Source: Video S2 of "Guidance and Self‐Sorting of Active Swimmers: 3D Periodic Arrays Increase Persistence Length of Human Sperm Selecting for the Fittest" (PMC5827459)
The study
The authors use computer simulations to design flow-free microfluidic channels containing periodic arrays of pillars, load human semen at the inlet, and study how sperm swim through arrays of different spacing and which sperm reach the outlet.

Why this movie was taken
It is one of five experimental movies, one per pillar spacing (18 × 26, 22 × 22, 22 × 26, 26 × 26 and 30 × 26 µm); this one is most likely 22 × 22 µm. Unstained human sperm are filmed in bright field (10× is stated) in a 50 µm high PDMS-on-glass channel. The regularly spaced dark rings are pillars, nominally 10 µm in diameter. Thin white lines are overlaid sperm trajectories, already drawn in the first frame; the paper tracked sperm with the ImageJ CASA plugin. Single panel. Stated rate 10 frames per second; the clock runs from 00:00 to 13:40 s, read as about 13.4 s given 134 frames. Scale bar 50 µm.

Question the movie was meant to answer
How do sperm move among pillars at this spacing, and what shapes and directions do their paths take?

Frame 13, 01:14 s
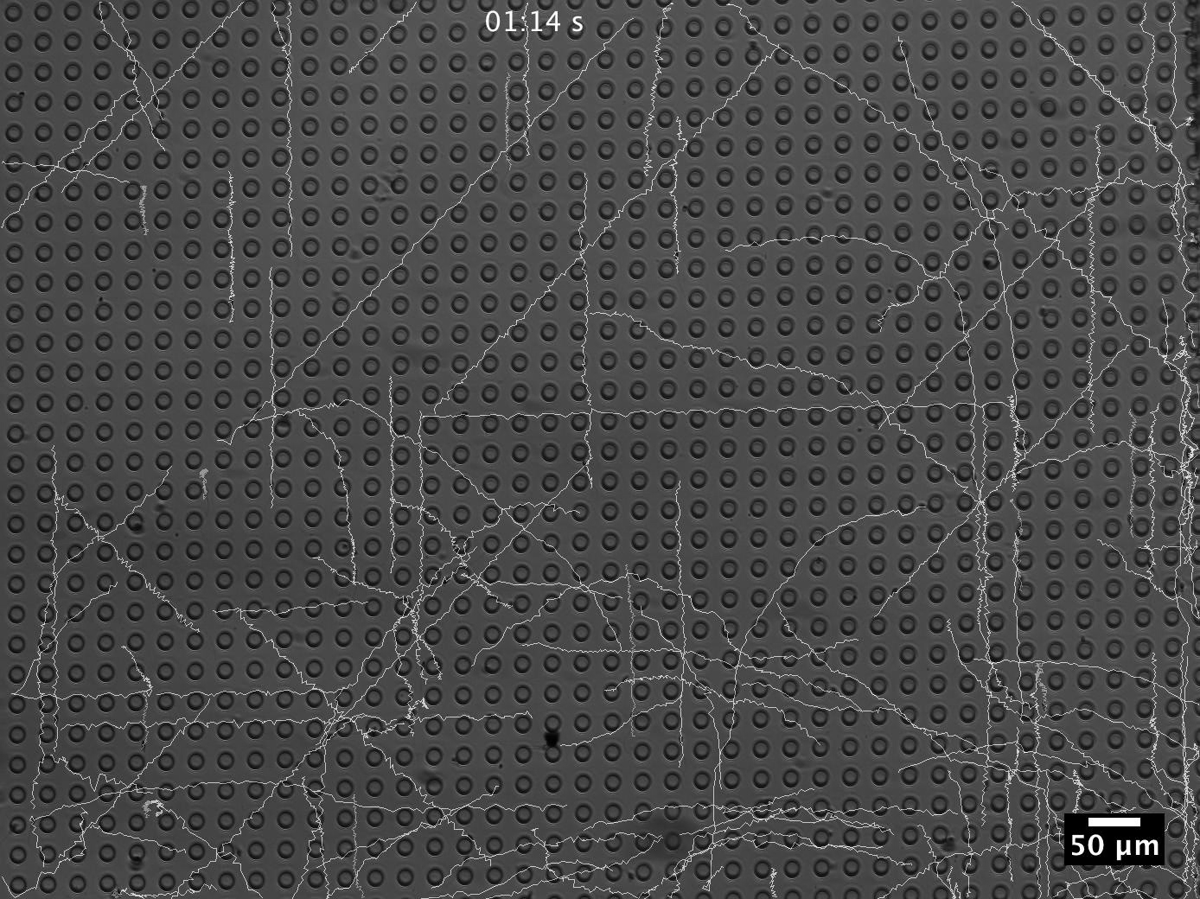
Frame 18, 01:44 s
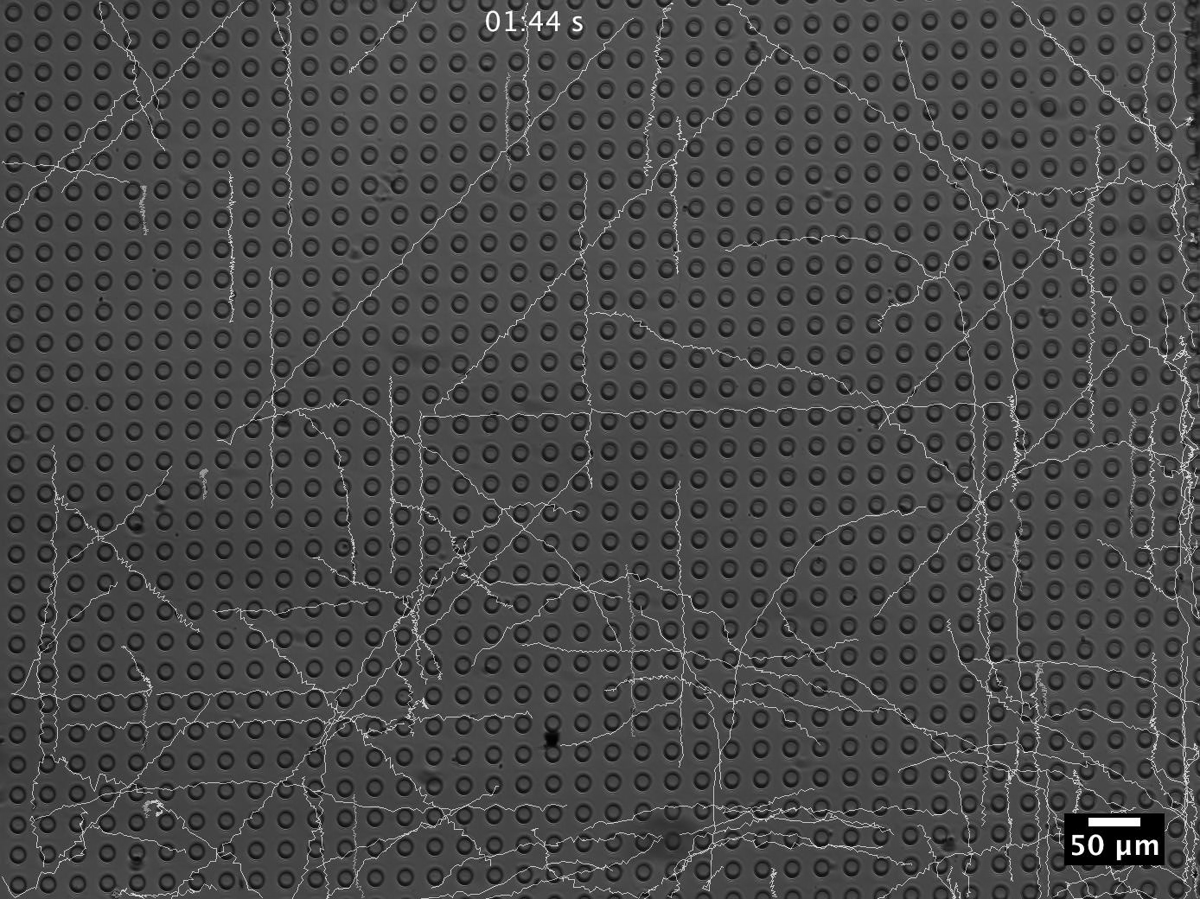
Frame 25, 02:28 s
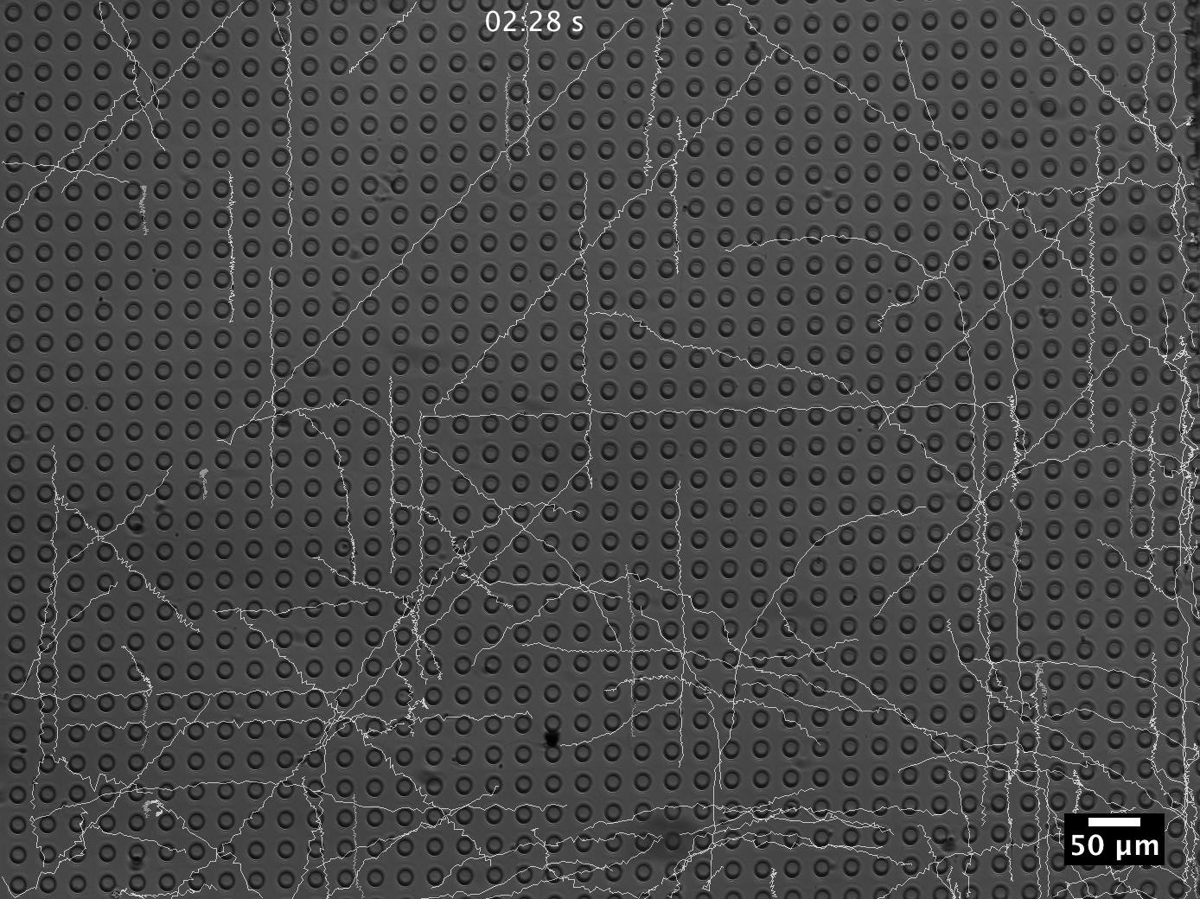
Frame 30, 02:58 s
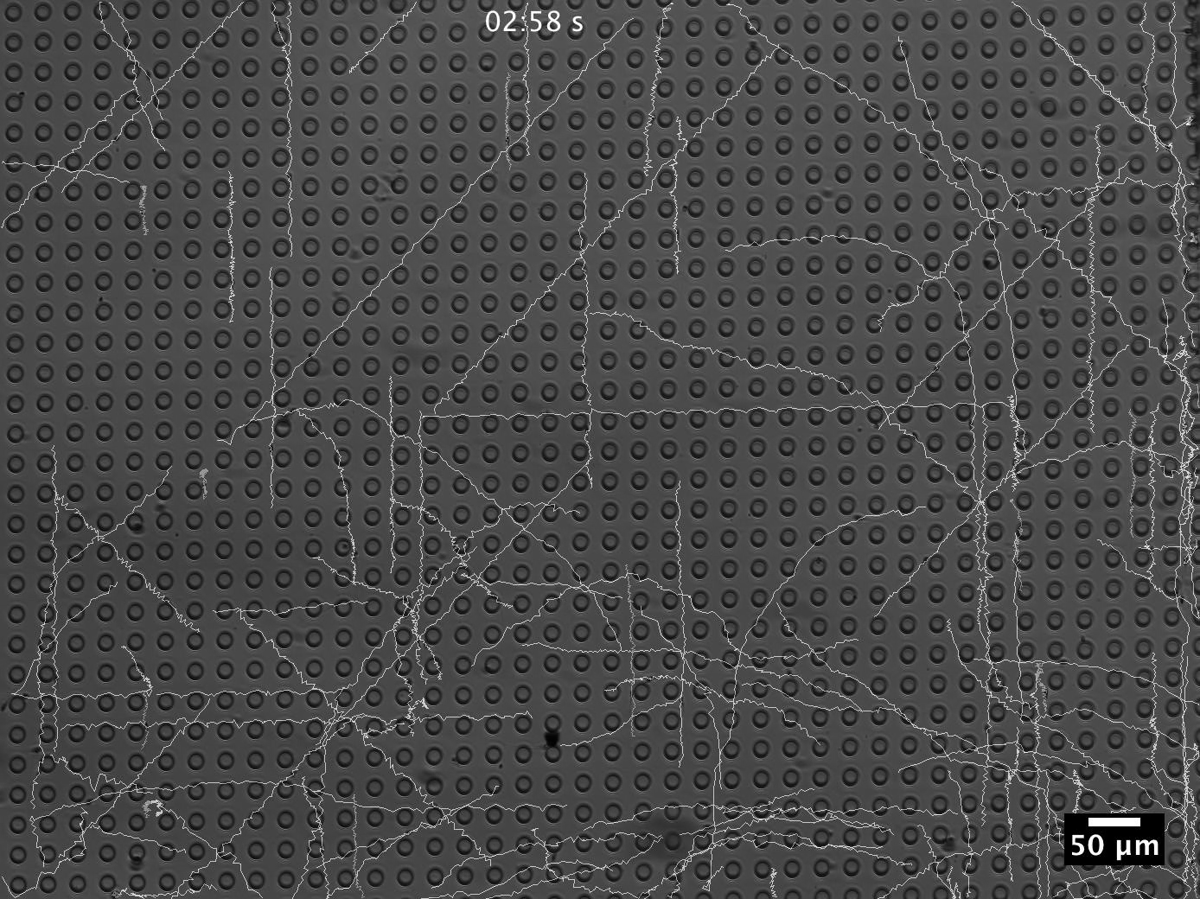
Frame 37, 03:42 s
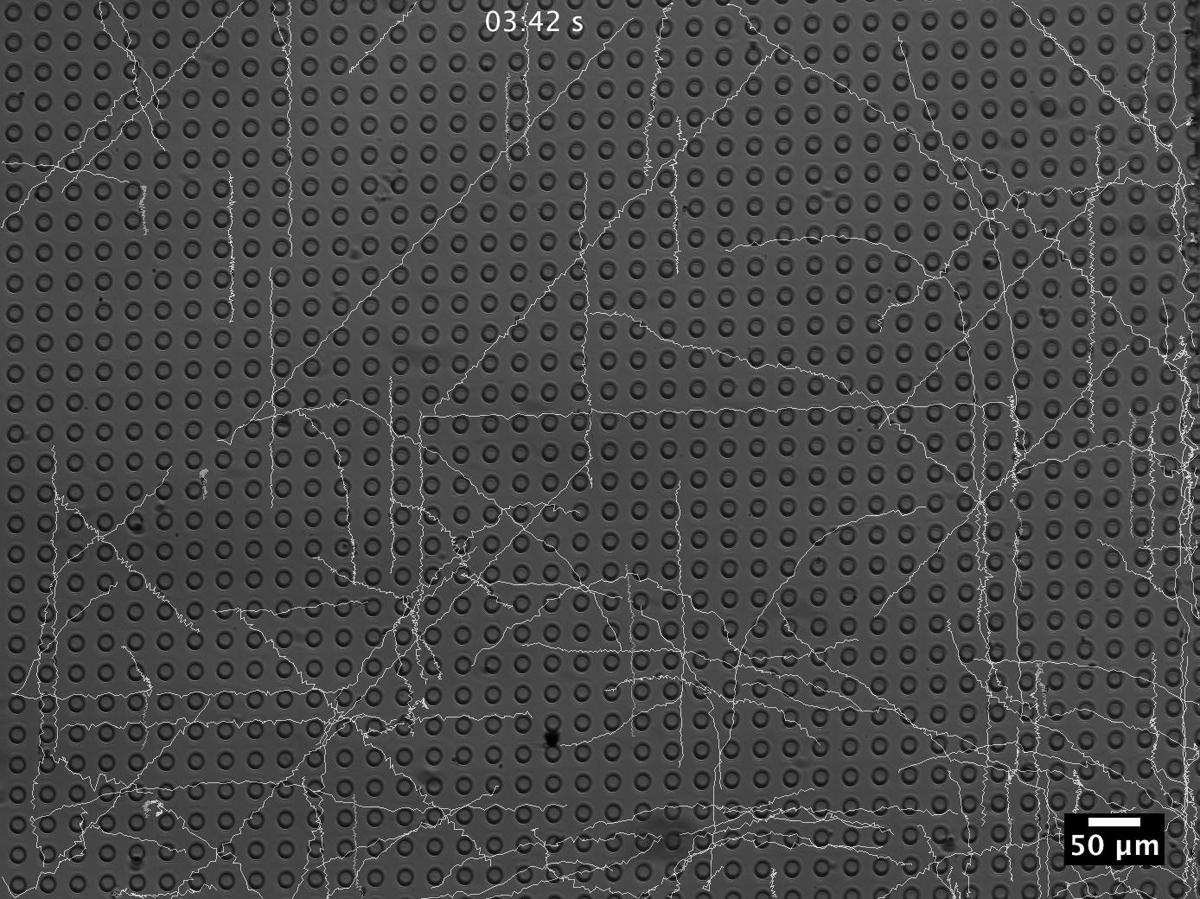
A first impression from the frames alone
Two modes of swimming in one array: lane-guided cells, and cells that ignore the pillars. Seen: cells that stay between pillars bend by about 9° per 100 µm and align with the lattice. Cells whose heads cross pillar outlines bend by about 22° per 100 µm and align less. About one in six followed cells crossed an outline in one 0.7 s interval, which should be impossible if pillars blocked the full channel depth. Inference: there is clearance at the pillar ends, or pillars are shorter than the channel, so some sperm swim at the floor or roof and escape guidance. A flat simulation of the array would miss this leak route, and it could change which sperm reach the outlet. The grouping is partly circular, because a cell that bends more is more likely to overlap an outline in projection.

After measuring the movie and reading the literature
Sperm cross pillars in two of five movies
In two of five movies of a sperm-sorting array, 47 of 88 and 50 of 157 tracked moving sperm appear to pass across pillars that should block them, while 0 of 285 do so in the other three, which suggests, without any height measurement, that some pillars leave a gap.

What could not be tested comes first: nobody measured pillar or head height here, and my heading-corrected focus test failed. The gap proposed below is therefore an inference.

The pillars are meant to be walls, yet in this movie many sperm cross them. I removed the static background and followed heads without using the drawn paths. In the clearest examples a head reaches a pillar, is visible inside its bright core, and leaves on the far side. By automatic tracking, 47 of 88 moving tracks spent at least two frames in cores, with 123 transits. Cores were taken as 3.3 µm, inside the nominal 5 µm radius, so the broad optical ring does not explain it. I checked five transits by eye, three of them clear.

The sister movies are the main control. The 26 x 26 µm movie repeats it, in 50 of 157 tracks. Three others show 0 of 43, 0 of 206 and 0 of 36. In S3 none of 16,737 detections lay in a core, where 792 would be expected by chance, and model heads placed there were always found. Location error and lens effects are thus unlikely. A different focal plane in those three movies is not excluded.

Crossers also bend more: 37 against 14 degrees per 100 µm. The first reader feared circularity, so I classed cells on one half of the track and measured the other. The difference held in this movie (34.6 against 12.4) but was weak in S4 (14.7 against 7.4, nine crossing halves). Against a simple guidance story, cells in leak-free S3 bend 22 degrees, and crossers here lie lower in the field. 'Align less' was not confirmed, by a weak index.

The best explanation is that pillars in the two filmed fields stop short of, or are not sealed to, the opposite face. Crossers' heads look different, as another focal height could make them, but this is uncorrected. Arcs turn both ways equally, so no surface is identified. Intrinsically curving cells remain a rival for the bending.

The parts of the paper that I read give no pillar-height measurement, draw 50 µm pillars, show simulated paths that go round them and do not mention crossing. Figs. 4-5, most supplementary figure images and Videos S7-S11 were not viewed. Sperm swimming modes near surfaces are known (abstract), so this is a caution about devices more than new biology: spacing and leakage vary together in five movies, and whether outlet chips leaked is unknown. The scale bar also disagrees with the stated pitches by about 1.34-fold.

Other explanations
1) Ring width or head-location error. Against: core test inside the nominal radius, clear transits, zero core detections in S3 and S5 by the same method. About 2%.
2) Pillar lens effect shifting the image of a cell beside it. Against: heads enter and leave on opposite sides; 0 of 285 tracks in three movies with similar pillars. Focus differs between movies, so not fully excluded. About 5%.
3) Focal plane: all arrays leak, but the gap layer is out of focus in S1, S3, S5. Untested; about 15%. It would change the two-of-five pattern, not the existence of a leak.
4) Pillars bent aside or missing. Against: no drift, crossed pillars look unchanged. Under 3%.
5) Circular grouping makes the bending difference. Against: S2 split-half (p=9e-6). For: the S4 effect shrinks strongly (36.5 to 14.7; p=0.04 on 9 crossing halves). About 15% that it explains most.
6) Crossers are intrinsically curving cells, or bending reflects place in the field (crossers lie lower, p=0.009). For: leak-free S3 cells also bend 22.3. Not excluded, about 25%.

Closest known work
Opened: only PMC5827459 (source, read in part). Same movies; guided straight paths, and simulated paths that do not enter pillars. New here: the count of pillar crossings and their absence in three sister movies.
Abstract only, not opened: PMC4667638 (human and bull sperm slither within 1 µm of a surface; height-dependent modes, no pillars); PMC4876399 (bull sperm corner, wall and bulk swimming); PMC6739365 (surface bacteria scattered by micro-obstacles); PMC10206458 (Paramecium and pillars); PMC13187331 (bull sperm circling and wandering).
In titles, abstracts and openings from 7 searches I found no report of sperm passing a pillar array at the pillar ends. This is a limited search and does not show that none exists.

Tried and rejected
Drawn-line occupancy (line brightness depends on background). Pillar-outline overlap (ring too broad; replaced by core passage). One-handed turning (16 vs 17; 10 vs 9). Four-fold alignment index (cancels axial against diagonal lanes; no difference). Heading-corrected focus (script failed). A single local defect: transits occur in all thirds of the field, more at the bottom of S2 (13, 21, 89 for 871, 1567, 3297 tracked points), so the leak may be graded.

